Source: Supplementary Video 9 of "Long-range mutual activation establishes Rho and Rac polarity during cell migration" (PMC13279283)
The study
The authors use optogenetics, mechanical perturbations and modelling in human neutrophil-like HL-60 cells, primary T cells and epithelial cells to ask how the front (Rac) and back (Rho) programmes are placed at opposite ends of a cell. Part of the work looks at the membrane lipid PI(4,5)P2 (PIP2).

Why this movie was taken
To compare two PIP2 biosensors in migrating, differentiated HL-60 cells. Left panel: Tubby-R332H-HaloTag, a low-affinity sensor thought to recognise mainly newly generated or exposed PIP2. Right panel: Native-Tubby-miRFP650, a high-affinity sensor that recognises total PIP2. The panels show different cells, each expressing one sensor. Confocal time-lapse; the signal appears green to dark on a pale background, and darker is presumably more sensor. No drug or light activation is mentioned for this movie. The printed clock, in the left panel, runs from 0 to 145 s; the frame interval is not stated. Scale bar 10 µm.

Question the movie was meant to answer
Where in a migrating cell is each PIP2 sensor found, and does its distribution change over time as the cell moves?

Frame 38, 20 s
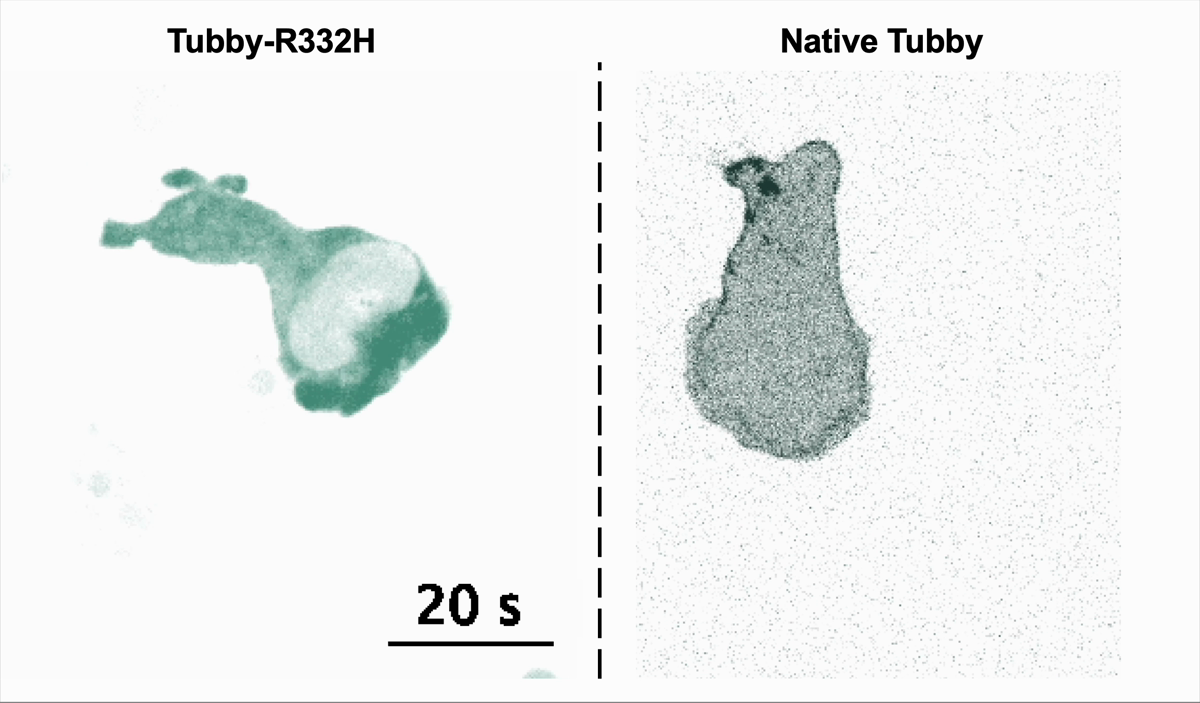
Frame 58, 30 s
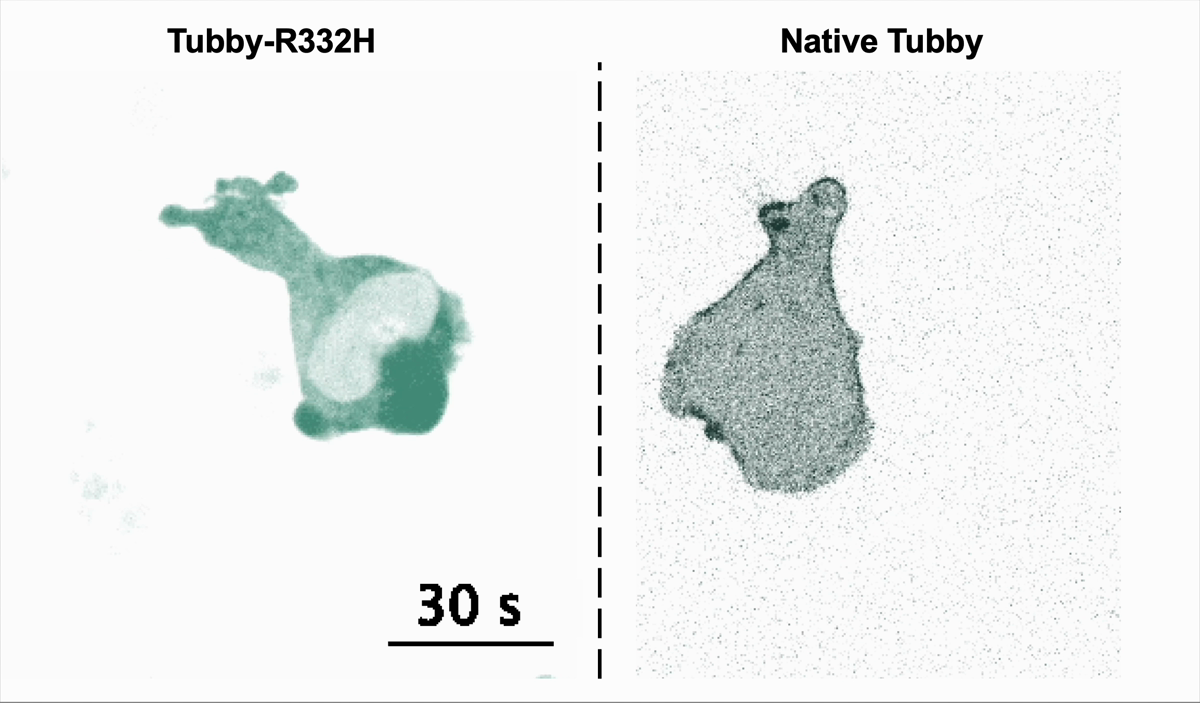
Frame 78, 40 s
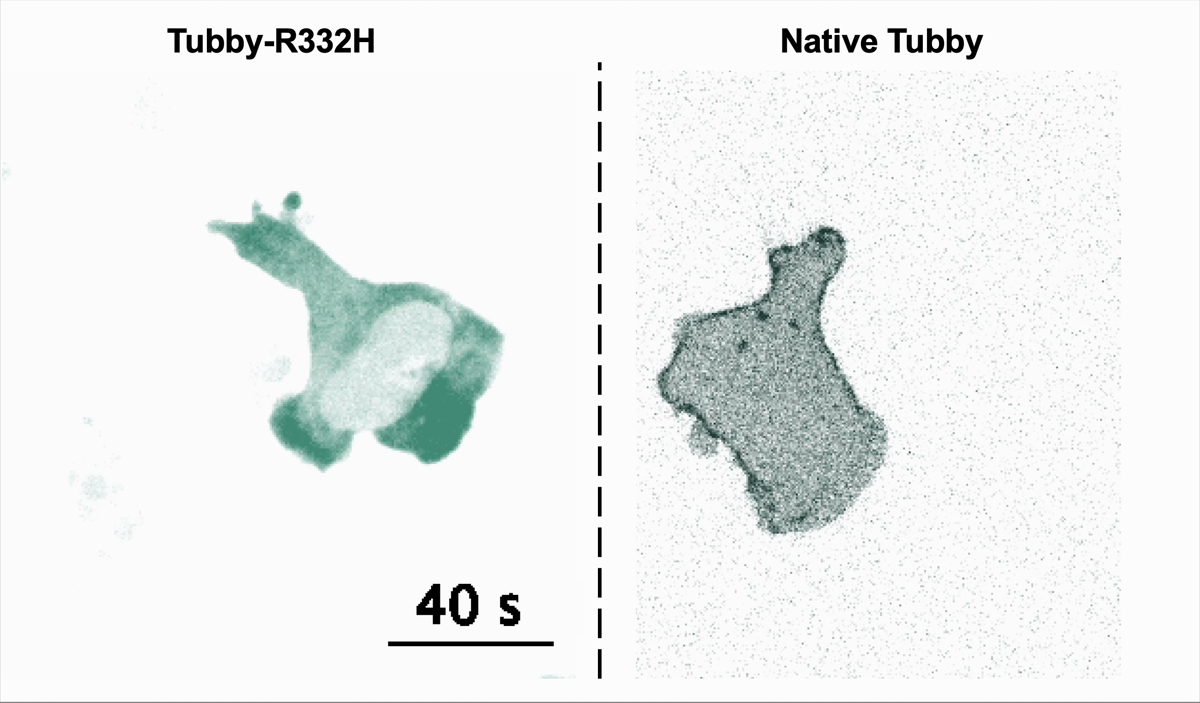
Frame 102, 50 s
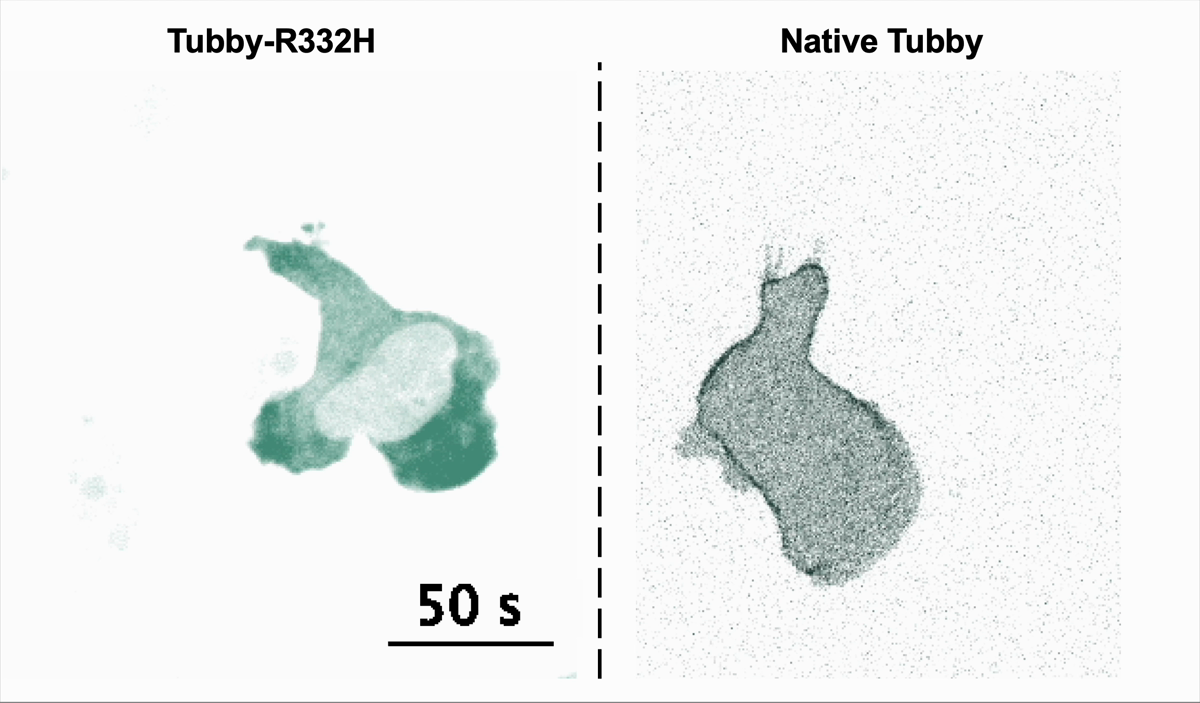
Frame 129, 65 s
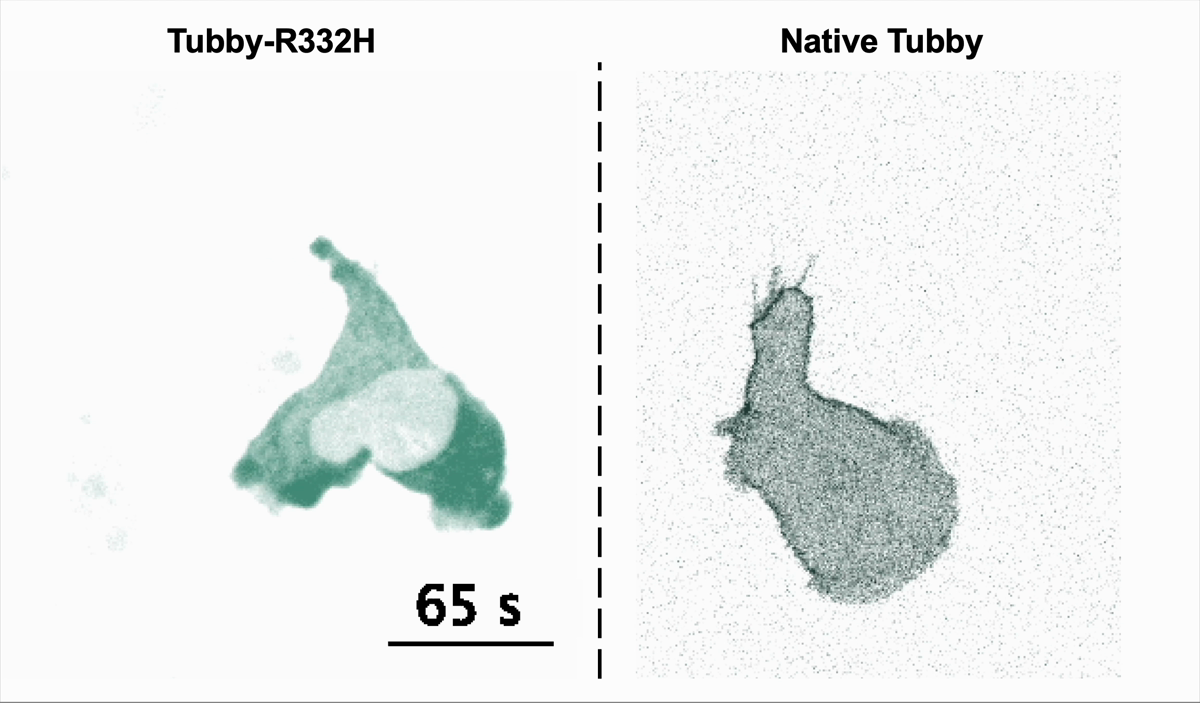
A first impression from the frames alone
New protrusions grow beyond a retained PIP2-rich line, as if the old cell edge persists inside. Seen: several veils extend past a dense line that continues the adjacent flank rim, and the line stays after the veil has grown. The notes mention single cases but not that the arrangement recurs. Inference: the line could be the former cortex, rich in PIP2 and attachment proteins, kept as a fence that limits lipid or protein exchange between body and protrusion. The plain alternative is the steep wall of the thick body seen edge-on above a thin lamella.

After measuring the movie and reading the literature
Some veils extend beyond a dark body edge
In one crawling neutrophil-like cell, 3 of 8 places examined clearly show a thin veil beyond a dark line of PIP2 sensor; where the line could be followed it moved with the thick cell body, so it is more likely the body's edge than an old cell edge left behind as a fence.

Three tests that would settle the cause cannot be run here: an inert membrane marker in the same cell, a z-stack, and photobleaching across the line. What follows is about one cell.

A crawling neutrophil pushes thin sheets out of a thicker body. The first reader saw, in the native-Tubby cell, veils extending past a dense line joined to the flank rim, and proposed that the line is the old cell edge kept as a PIP2-rich fence.

The line is clear in 3 of 8 places examined: the left flank veil at 10-15 s, the small left veil at 35-50 s and the late veil in 10 of 10 images at 95-140 s. Two more are borderline and three fail, among them the lobe at 80 s that the reader listed. Segments were chosen by eye. An unbiased scan found interior ridges no more reliably behind advancing than static edges, and most often behind retracting ones. So it is a set of local cases, not a rule for new protrusions.

The retained-edge reading does not hold where the line could be followed longest. The late line moved outward in 9 of 9 steps, ending 1.2-1.8 µm beyond the 90 s outline. The small veil's line retreated with its flank. Evidence for brief retention exists: at 10-15 s the line matches the rim of 5 s before, and at a bleb base in Video 7 an arc stays near the former edge, with ezrin briefly stronger there than on the bleb rim.

A fence has no support. Veil and body sensor levels are similar in most clear veils; the late veil is darker than the body until about 125 s, and two images show a paler veil close to the cell edge. Equal levels do not measure diffusion, so the fence is untested.

The plainest reading, at about 65%, is the body's steep wall seen edge-on beside a thin sheet. The line is about as dark as the free flank, though the late one reaches 1.1-1.2 times it, which leaves room for folding or real enrichment. In Video 7 a membrane dye also marks a bleb base (n = 1, with puncta). Earlier light-sheet work describes HL-60 pseudopods as sheets under 0.75 µm thick growing from a body coated with cortical actin (PMC5614560).

The paper does not describe the line in the passages read, but Fig. 5e shows a native-Tubby cell with a pale veil beyond a dark front edge, possibly the same cell. What is left as new is small: a PIP2-sensor line at a junction already known, moving with the body, in one cell.

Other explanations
1. Former cortex or edge retained in place (about 15%, mainly for the brief early veils). For: u2-u3 line position and the Video 7 bleb base. Against: the late line drifts up to 1.8 µm beyond the former outline; for earlier advancing edges, ridge position is no tighter about the 5-s-old edge than about the current edge (SD 0.38 vs 0.37 µm) and looser about the 10-s-old edge (0.67 µm) (noisy).

2. PIP2-rich fence limiting exchange (about 5%). For: an actin cuff does this in frustrated phagosomes (PMC5897098). Against: similar sensor level on both sides in most clear veils. Untested, not refuted: equal levels do not measure diffusion.

3. Folded or overlapping membrane at a ruffle's root (about 13%). For: the late veil is darker than the body until about 125 s, then pales; ridges are commonest behind retracting edges, where membrane may fold. Against: nothing direct; no z data.

4. Noise or display artefact for the three clear places (about 2%). Against: excess well above the null in most of their images.

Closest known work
Nearest opened: PMC5614560 (passages read). HL-60 pseudopods are free-standing thin sheets growing from the body; a utrophin probe for cortical actin coats the body and is largely absent from the sheets. Same: cell type, and a thin veil beside a cortex-bounded body. Differs: no PIP2 sensor and no line followed. What is left as new: the native-Tubby line at this junction and its movement with the body, in one cell.
PMC5897098 (passages read): an actin cuff is a diffusion barrier separating PIP2-rich surface membrane from the phagosomal cup, shown by photobleaching. Differs: phagocytosis, with a sharp PIP2 difference not seen here.
PMC12699424 (opened, abstract only): in blebs a new cortex forms while the old one is degraded. Same: old edge beneath a new protrusion. Differs: bleb, Dictyostelium, no PIP2.
PMC6805013 (passages read): bleb-based protrusions in confined HL-60 cells; no PIP2 line in those passages.
Search listings only: PMC11802916, PMC4358915.

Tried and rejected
- Averaging along former outlines of newly gained areas: a broad peak (102-106 vs about 90-95) that shifts from 0.4-0.6 µm inside the 5-s-old outline to about 0 on the 10-s-old one and flattens at 15 s. Mixed by the moving rim; partly compatible with brief retention.
- Ridge depth against advance: slope 0.46 at 5 s and 0.08 at 10 s for the earlier images. The 5 s slope goes partly against my reading. Threshold too low (30% hits at static edges), so not relied on.
- First Video 7 crops missed the bleb base; redone in checks.
- Video 2's eight cells carry a Rho sensor; Video 4 is micropipette aspiration.

